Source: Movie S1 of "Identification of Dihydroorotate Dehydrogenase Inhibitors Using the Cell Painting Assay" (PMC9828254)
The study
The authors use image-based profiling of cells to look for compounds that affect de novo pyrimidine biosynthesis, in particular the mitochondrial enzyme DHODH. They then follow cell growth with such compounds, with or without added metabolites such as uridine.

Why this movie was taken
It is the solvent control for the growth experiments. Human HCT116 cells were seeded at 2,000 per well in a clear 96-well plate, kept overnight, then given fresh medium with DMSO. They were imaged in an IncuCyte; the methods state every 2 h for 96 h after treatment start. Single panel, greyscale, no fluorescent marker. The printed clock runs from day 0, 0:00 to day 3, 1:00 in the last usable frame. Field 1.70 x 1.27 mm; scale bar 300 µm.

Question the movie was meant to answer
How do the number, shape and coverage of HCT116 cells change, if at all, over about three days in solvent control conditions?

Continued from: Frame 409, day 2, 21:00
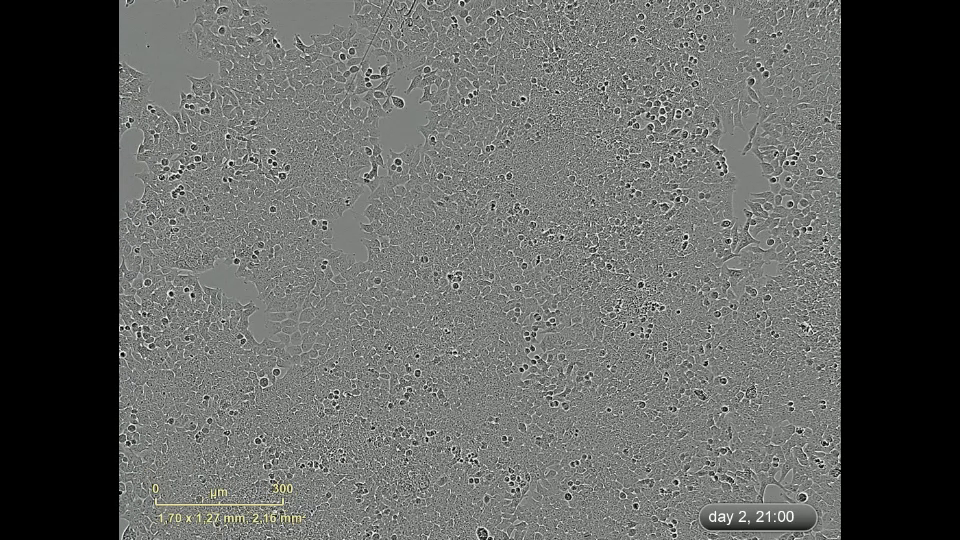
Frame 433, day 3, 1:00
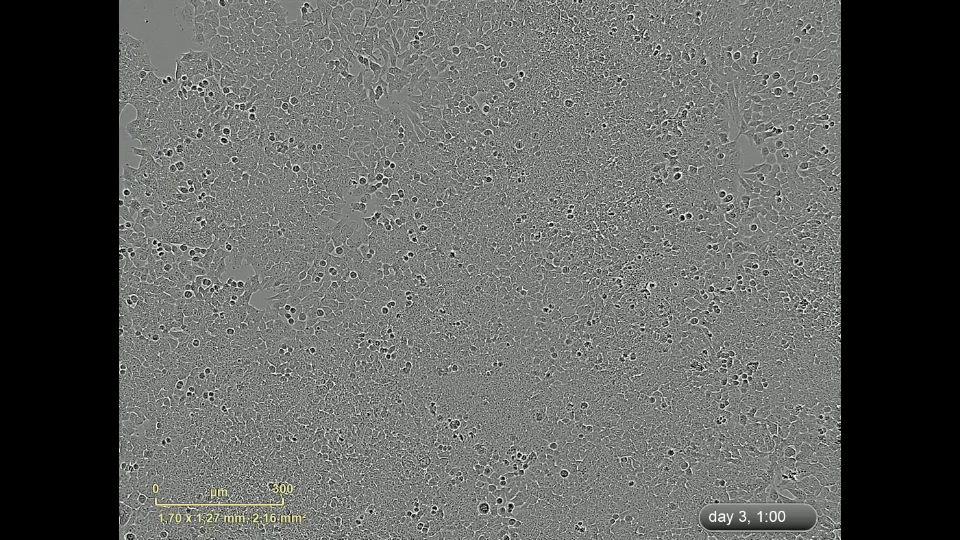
HCT116 cells are closing the last uncovered patches in an almost confluent monolayer. The lower-left opening narrows to two small holes, the upper-central and left-central gaps are bridged, and the right-hand channel and lower-right hole shrink to remnants; only the upper-left corner keeps much free plastic. Thin, stretched cells fan into several closing gaps, so lamellipodial crawling probably outpaces division there.

Round cells, many in pairs, remain common and appear in new groups while the upper-right cluster disperses. Turnover like this fits continuing asynchronous mitosis and weakens my suggestion that crowding was already reducing division. Several round cells now lie between the two inert lumpy bodies at the lower right, which have not changed with them.

Coverage has gone from about 7% to about 95% in 73 h, more than tenfold. That is roughly three or more doublings if cell area stayed similar, in line with the growth rate usually quoted for this line; packed interiors suggest number rose further. Pyrimidine supply has kept pace, while the covered area in three other wells of the study levelled off at about sevenfold. This movie cannot tell DHODH-dependent synthesis from uridine salvage.

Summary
HCT116 cells expand by linking three processes: division adds cells, adhesion and lamellipodial spreading turn new cells into covered area, and cadherin junctions probably hold neighbours in sheets. Division needs pyrimidine nucleotides from DHODH-dependent synthesis or uridine salvage. At 0:00 scattered singles, pairs and clumps covered about 7% of the plastic. Area grew slowly for ten hours, then doubled about every 14 h, so by 23:00 coverage had more than doubled even as groups alternately flattened and rounded. Islands had enlarged and begun joining by day 1, 9:00. They formed connected sheets covering about two thirds of the surface by day 2, 3:00, and four fifths by day 2, 12:00. At day 3, 1:00 the monolayer was almost complete, about 95%, and cells stretched into the last never-covered gaps. One isolated cell could be followed: it had become two by 18:00 and showed four by day 1, 13:00. Rounded cells, probably many mitotic, persisted throughout. Two lumpy bodies at the lower right, which settled in the first three hours and never spread or divided, are probably debris or dead aggregates. Widespread death or detachment never appeared.

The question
Number and coverage rise strongly, and shape shifts from many isolated rounded or spindle cells to tightly packed polygonal epithelium, with scattered rounded cells remaining. Frames at 0:00, day 1, 9:00, day 2, 3:00 and day 3, 1:00 show this clearly. Coverage rises more than tenfold in 73 h; number probably rises by three or more doublings, but cells were not counted throughout, and coverage loses value near confluence. The movie therefore answers coverage and shape clearly, number partly. Its identity as the solvent control is not secure. Of five companion movies compared, three level off at about half coverage and two fill the field as this one does, but their file order does not match the treatment list. This well could be DMSO, DMSO plus uridine, or a compound rescued by uridine. It cannot show what DMSO itself does without an untreated well, nor separate synthesis from salvage.

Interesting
First, groups contract and reflatten within hours, out of phase with neighbours, and isolated sisters can hide in one round outline. Left of centre, two spread cells share a single round outline from 7:00 to 20:00, then open into about four beads and respread. This could be pulsed actomyosin contraction, clustered sister mitoses or both. The reversibility is clear; the cause is not. A myosin reporter with a FUCCI cell-cycle reporter, plus ROCK inhibition, would separate them.

Second, area lags for about ten hours, then grows faster than this line usually doubles in number. Cells may divide slowly after the medium change, or slow spreading may hide steady division and later release it as area. I am fairly sure of the lag in area, but unsure that division lags. Nuclear counts with H2B-GFP at several seeding densities would test this.

Third, the three companion wells that stall keep pace with this one for about 40 h before they level off. If they are the compound wells, cells may be living on stored nucleotides, or on residual synthesis, for about two cycles. I am confident of the late divergence, not of its cause. Measuring UTP and CTP over time, with uridine added at different hours, would decide.

